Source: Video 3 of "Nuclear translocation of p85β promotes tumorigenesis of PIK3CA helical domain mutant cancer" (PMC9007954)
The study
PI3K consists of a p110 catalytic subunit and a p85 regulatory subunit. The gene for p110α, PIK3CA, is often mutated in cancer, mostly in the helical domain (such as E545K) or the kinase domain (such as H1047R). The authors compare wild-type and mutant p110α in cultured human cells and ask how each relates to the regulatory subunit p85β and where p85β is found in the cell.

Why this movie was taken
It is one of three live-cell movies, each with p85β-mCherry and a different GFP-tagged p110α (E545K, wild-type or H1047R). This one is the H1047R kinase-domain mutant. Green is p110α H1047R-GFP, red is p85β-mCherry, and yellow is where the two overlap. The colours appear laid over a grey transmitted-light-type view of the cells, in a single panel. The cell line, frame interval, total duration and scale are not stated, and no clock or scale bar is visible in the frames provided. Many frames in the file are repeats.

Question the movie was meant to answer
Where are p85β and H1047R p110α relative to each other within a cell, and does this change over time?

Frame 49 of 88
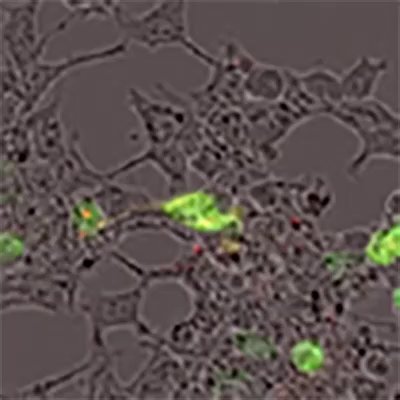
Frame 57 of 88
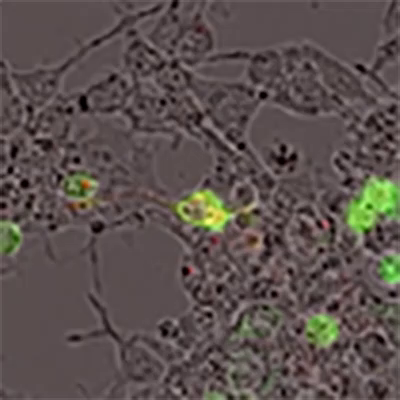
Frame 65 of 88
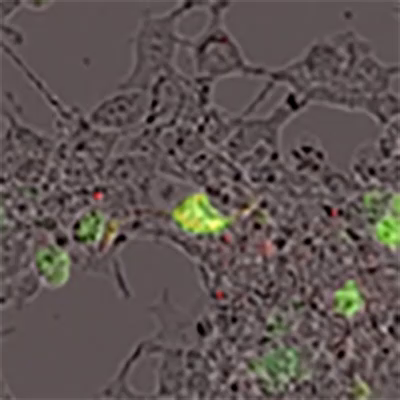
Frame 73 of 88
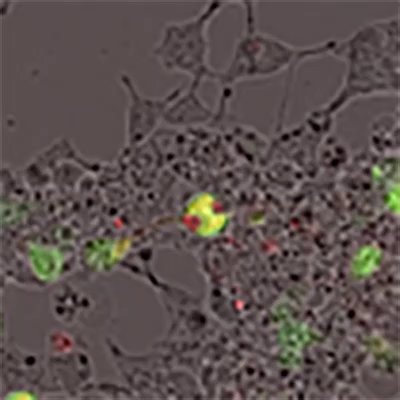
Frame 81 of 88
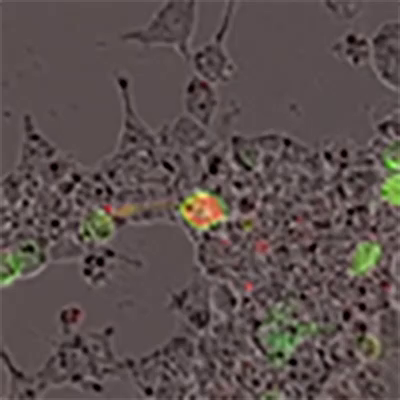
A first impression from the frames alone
Rounding co-expressing cell loses p110α-GFP but keeps p85β-mCherry, leaving a p110α rim around a p85β-rich core. Seen: p110α H1047R and p85β largely overlap at 65. At 81 the cell is compact, p110α-GFP has fallen to about half of its level at 65, and it remains mostly as a rim. p85β-mCherry is level or slightly higher and fills the core. Other p110α-bright cells stay bright, so general bleaching is a poor explanation. Established: p110α is normally stabilised by p85, H1047R binds membrane lipid more strongly than wild type, and GFP is more acid-sensitive than mCherry. Inference: the cell may be degrading p110α separately from its partner, keeping a membrane-bound remnant, or dying with an acidified cytoplasm. The first two would mean that the dimer comes apart in one cell within one or two recorded steps.

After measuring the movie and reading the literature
Rounding cell loses one PI3K subunit's colour first
In one cell making both halves of the PI3K enzyme, the green-tagged half dims by half and is left as a shell as the cell rounds up, while the red-tagged half stays; cells with the normal enzyme also lost green but formed no shell, and the movie cannot say whether the enzyme split or the green tag failed in a sick cell.

The movie asks whether the PI3K regulatory subunit p85β (red) stays with the kinase-domain mutant p110α H1047R (green). The paper says it does. The first reader saw the two part in a rounding cell.

What cannot be tested comes first: there is no nuclear, viability or pH marker and no z-stack, so the cause stays inferred.

The observation holds, in 1 of 4 tracked co-expressing objects over 3 movies. The 88-frame file contains only 11 distinct images. From image 65 to 81 the cell's total GFP falls to 49% while mCherry is level or slightly up (+9%). The red/green ratio, 0.52-0.70 over the first nine images, becomes 0.93 and then 1.39; GFP turns from core-bright to shell-like, and channel correlation drops from 0.88 to 0.19. Low-mCherry green neighbours do not fade, red does not mask green, and channels register within a pixel. At 73 two GFP-poor, mCherry-positive patches lie at the cell's edges, and a similar hole existed at 33.

Some measurements cut the other way. GFP had already dropped between 49 and 57, before rounding. A neighbouring H1047R cell with some red fluctuates and forms no shell. mCherry in the patches is below cytoplasmic level.

The controls split the finding. Between images 25 and 57 the wild-type cluster in Video 2 loses 54% of GFP and 24% of mCherry while a GFP-only cell stays bright, so green loss is not special to H1047R. That cluster does not shrink and its channels stay overlapped, so it does not reproduce the shell. The E545K cell shows neither. A green-rim/red-core body in Video 1 separates into two bodies, a warning against reading such a picture as one cell's interior.

The leading explanation, a little under one half, is a failing over-expressing cell whose GFP signal drops before mCherry. GFP quenching in engulfed corpses is published and mCherry is called pH stable. It explains the shell and sharp patches poorly. Genuine separation into GFP-poor, possibly nuclear, compartments is open at about one in five; the paper's fractionation speaks against it. Selective destruction with a membrane remnant is less likely, since wild-type also fades and microinjected H1047R complex was not constitutively at the membrane.

The paper neither reports nor measures this. Fig. S3h has uncommented coloured fringes at 48 h for H1047R. The last image sits awkwardly with 'did not dissociate', but one unmarked cell cannot overturn it. Swapped tags, a nuclear dye and a caspase or pH reporter would decide.

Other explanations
1. Real spatial separation (about 20%): p85β sits in compartments, possibly nuclei, from which p110α H1047R is excluded. Test needed: nuclear dye, z-stack; not possible here. For: GFP-poor, mCherry-positive patches at 73 and one similar hole at 33; the 73 picture resembles the E545K 48 h panel of Fig. S3h, green bow-tie with red filling the cell. Against: mCherry in the patches is only 0.58-0.71 of cytoplasm, so not enriched; other holes (41, 57) show less contrast (GFP 0.32-0.36, mCherry 0.45-0.60); the paper's fractionation and staining find p85β cytoplasmic with H1047R; 0 of 3 other tracked co-expressing objects show it.
2. Selective degradation of p110α H1047R with a membrane-bound remnant (about 10%). Test needed: proteasome inhibitor, membrane marker; not possible. For: total GFP falls, mCherry does not; drug-induced, HER2-p85β-dependent loss of mutant p110α is described in a review. Against: no drug is stated for this movie; wild-type p110α-GFP also falls in Video 2; a rim in one composite is not membrane binding; microinjected H1047R complex did not constitutively bind the plasma membrane.
3. A second red object on or in the cell, or focus shift of a sphere (about 15%). Test needed: z-stack. For: in Video 1 a green-rim/red-core body (correlation about -0.6) becomes a green and an orange body side by side by image 25. Against: mCherry total is continuous with the same cell; focus alone should affect both channels.
4. Bleaching, display scaling, misregistration, red masking green (about 5%): disfavoured by checks, but bleaching confined to co-expressing cells is untested.
5. Something else (about 5%).

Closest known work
Nearest: PMC9007954 (opened, source): p85β separates from helical-domain mutant p110α and enters the nucleus, same reporters; denies separation with H1047R. Left as new: one H1047R cell in which the two signals part late in the movie, cause unknown.
PMC7612538 (opened): GFP quenched in engulfed apoptotic cells while a red acid-activated sensor rises; same kind of green-to-red change, but engulfed corpses and a different red protein.
PMC4914982 (opened): pH-stable GFP; sfGFP pKa 5.9; mCherry called pH stable; no dying cells.
PMC11665392 (opened, review): cites Song 2022, inhibitor-induced degradation of mutant p110α needing HER2 and p85β; drug-induced; primary paper not opened.
PMC3985441 (opened): microinjected H1047R/p85α not constitutively at the plasma membrane; p85α, pre-formed complex carrying one dye.
PMC13215363 (opened): p110-free p85β in nuclei of liver cancer cells; not H1047R.
PMC9837058 (search abstract only): PIK3CA mutations increase membrane recruitment in vitro.

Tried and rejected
Bleaching (low-mCherry green neighbours flat; not tested for co-expressing cells); frame-wide display change (frame 65 background offset subtracted); red masking green; misregistration; H1047R-specific GFP loss (WT cluster also loses GFP); the left neighbour as a second case (fluctuates, no shell); the Video 1 green-rim/red-core body as a repeat (two bodies). The Video 2 figures before image 25 were set aside for the loss estimate because several touching cells were segmented together. Half-maximum footprints at 81 were set aside because the threshold is ill-defined for a hollow signal. Searches found no report of H1047R/p85β separation in dying cells.

